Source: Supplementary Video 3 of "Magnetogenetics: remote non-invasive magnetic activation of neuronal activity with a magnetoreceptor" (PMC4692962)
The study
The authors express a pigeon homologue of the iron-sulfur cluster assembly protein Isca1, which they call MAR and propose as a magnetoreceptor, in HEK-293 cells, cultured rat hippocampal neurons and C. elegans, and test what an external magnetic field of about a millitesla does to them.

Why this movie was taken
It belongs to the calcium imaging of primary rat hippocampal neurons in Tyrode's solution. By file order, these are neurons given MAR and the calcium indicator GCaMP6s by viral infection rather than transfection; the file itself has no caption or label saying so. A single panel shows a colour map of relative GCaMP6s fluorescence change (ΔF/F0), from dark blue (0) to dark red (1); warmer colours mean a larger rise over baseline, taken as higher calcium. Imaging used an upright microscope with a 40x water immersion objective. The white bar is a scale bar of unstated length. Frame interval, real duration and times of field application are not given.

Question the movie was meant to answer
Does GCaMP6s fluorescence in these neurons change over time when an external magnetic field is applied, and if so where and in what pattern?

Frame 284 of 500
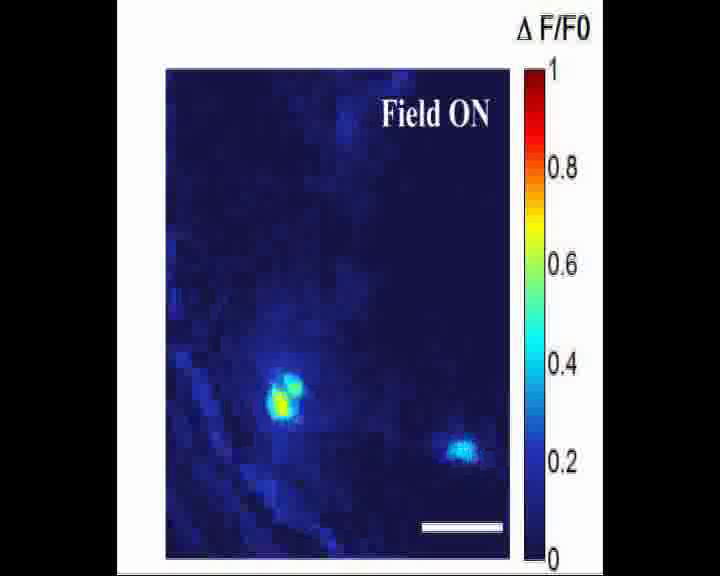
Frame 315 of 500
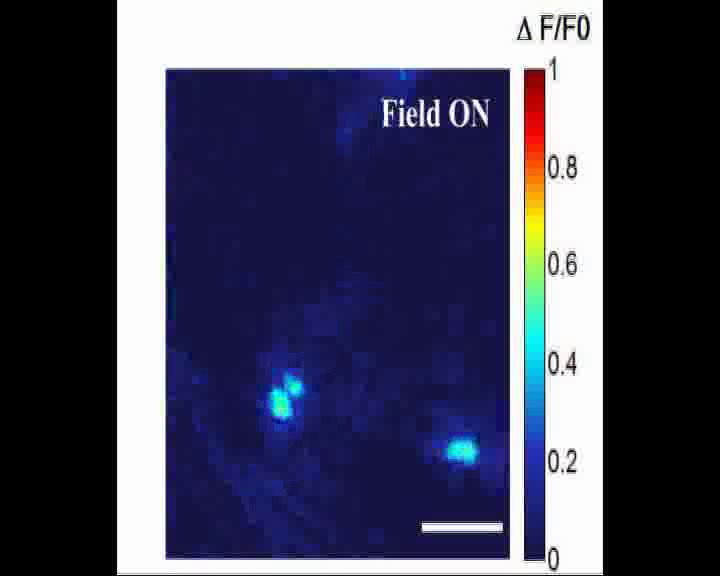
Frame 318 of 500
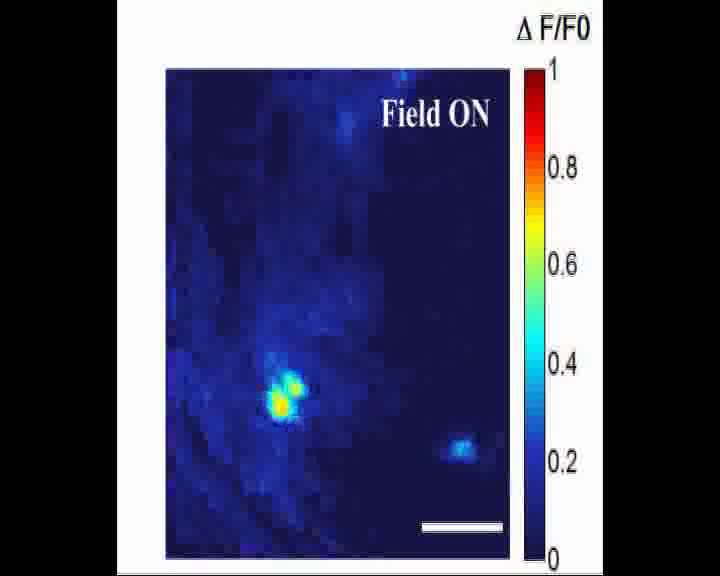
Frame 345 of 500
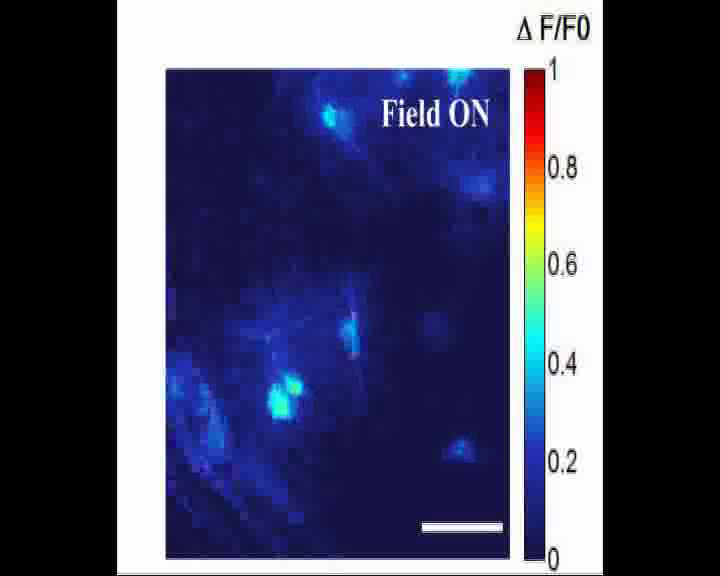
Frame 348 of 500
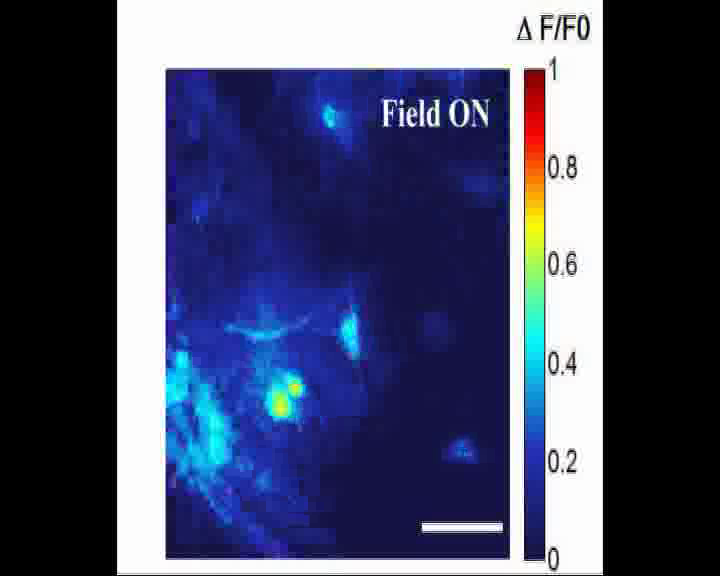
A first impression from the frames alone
Ordered relocation of calcium activity toward one side of the culture. Frames: active sites move from the inward pair and scale-bar site (257-314), to the upper sites (328-348), the slender compartment and border (355-399), then the lower-edge bodies (413-456). Sites on the far side fade first, and the border and lower edge are the last still raised. Inference: this could be a slow spreading excitation or stress front (glutamate, potassium or calcium overload), or a focal plane tilting progressively across the culture. The geometry is not what a uniform field acting on every expressing cell would readily predict.

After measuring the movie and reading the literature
Neurons light up in patches, not a wave
In this single film groups of neurons brighten one after another once the field label is shown, and those on one side stay bright longest, but their start times do not fit a simple travelling front, and the picture also has sudden brightness jumps that can raise one region while lowering another.

Limits first. This is one film without a calcium-insensitive channel, and my planted-front power test and jump-correlation significance test failed to run. I can say what order is seen, not what causes it.

The sequence the first reader described is there. With the colour scale turned back into numbers, 17 of 18 measured sites follow the stated group order at half-height: the scale-bar cell and inner pair (254-261), upper sites (301-335), slender cell and border (345-385), then two lower-edge bodies (415-422). One cell beside the pair breaks it, at 351. All 5 far-side sites fade before any of the other 13, and 7 of 18 have not fallen to half when the film stops.

Is this one process crossing the culture? Half-maximum start times do not show it. Planar order is absent in three of three tests and single-source order in two of two. Neighbours usually start together (14 of 18 within 27 frames), but 4 of 18 differ by 90-168. Evidence for order must be stated too: fading times are later towards the lower left (R2 about 0.58, p about 0.001; p=0.046 after merging neighbours), and centre-of-mass times are ordered before merging (p=0.017) but not after (p=0.11). So cells start in patches and fade with a directional bias; an irregular front remains possible.

The optical alternative has evidence behind it. Of seven single-image brightness jumps, three move sites in opposite directions: at 315 the pair falls 0.19 while the scale-bar cell rises 0.17. Two precede the field label, one of them brightening only the left. A shift of focus, tilt or illumination would do this (inference). Shared fast residuals show that it reaches most traces. Yet the jump maps resemble the slow relocation poorly (r 0.06-0.37), 16 of 18 sites rise to at least 0.31, and 5 of 5 checked cells stay in place. I take the rises as mostly calcium, with optics possibly exaggerating the fading bias; slow defocus with another footprint is not excluded.

The complete pattern repeats in 0 of 2 testable movies: MOESM9 shows staggered cells and a slow lower-edge rise without spatial order, and MOESM6 is inconclusive.

The paper plots latencies from about 0 to 24 s and attributes uneven activation to expression, alignment or field, but what I read does not map timing to position or mention the jumps. Slow travelling calcium plateaus are known after viral GCaMP expression in vivo. An independent group saw no magnetic response (abstract); the authors dispute it. This is a caution about one film, not a demonstrated biological front.

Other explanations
1. Slow spreading excitation or stress front (about 14%). For: 17 of 18 sites follow the group order; 14 of 18 neighbours start together; offset and centre-of-mass order; viral GCaMP can give slow travelling plateaus (PMC11265795). Against: half-maximum onset order not detected in 5 of 5 tests; third, slender and band sites start 90-91 frames after the adjacent pair; lower body starts 168 frames after the scale-bar site. Not excluded: an irregular front along processes.
2. Progressive tilt or defocus causing the whole relocation (about 18%). For: 3 of 7 opposed jumps, 2 of 7 before the label, shifting ripples at the band, ring-like late slender cell, shared residuals, no bleaching or focus correction visible. Against: rises larger than the jumps in most sites, weak map match in 7 of 7 jumps, fixed compact cells in 5 of 5 checked. A slow defocus with a different footprint from the jumps is not excluded.
3. Direct magnetic response with a wide spread of latencies (about 4%). For: rises follow the label; wide latencies are plotted in the paper. Against: one trial, no control here, no response in an independent study (PMC5352684, abstract only).
4. Light-, handling- or health-related activity (about 4%): untestable here.

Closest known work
Nearest, opened: PMC4692962 (source). Same: wide single-cell latencies and heterogeneous activation. Left as new: only the position-versus-time description of this film (offset bias without detected onset order) and the brightness jumps.
PMC6240619 (opened): authors' reply defending long latencies and denying unhealthy cells; no spatial analysis.
PMC11265795 (passages opened): slow plateau-like calcium microwaves after AAV GCaMP, 200-300 um, 5-25 um/s, recruiting neighbours. Similar in slow local recruitment with a viral indicator; differs in being in vivo, weeks after transduction and truly travelling.
PMC5016093 (opened with keywords, no match; not used).
Abstract only: PMC5352684 (no response to magnetic stimulation in MagR-expressing HEK cells or primary neurons), PMC7318612 (axial-motion artefacts and a two-channel correction).

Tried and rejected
Front from the inner pair: distance against onset rho -0.24, p=0.38. Planar and radial onset fronts not detected. Lateral drift: 5 of 5 checked sites fixed. Jumps as sole cause: weak map match. Duplicate frames removed. Failed, no result: Mantel, planted-front power and shifted jump-correlation tests, and automatic label timing.

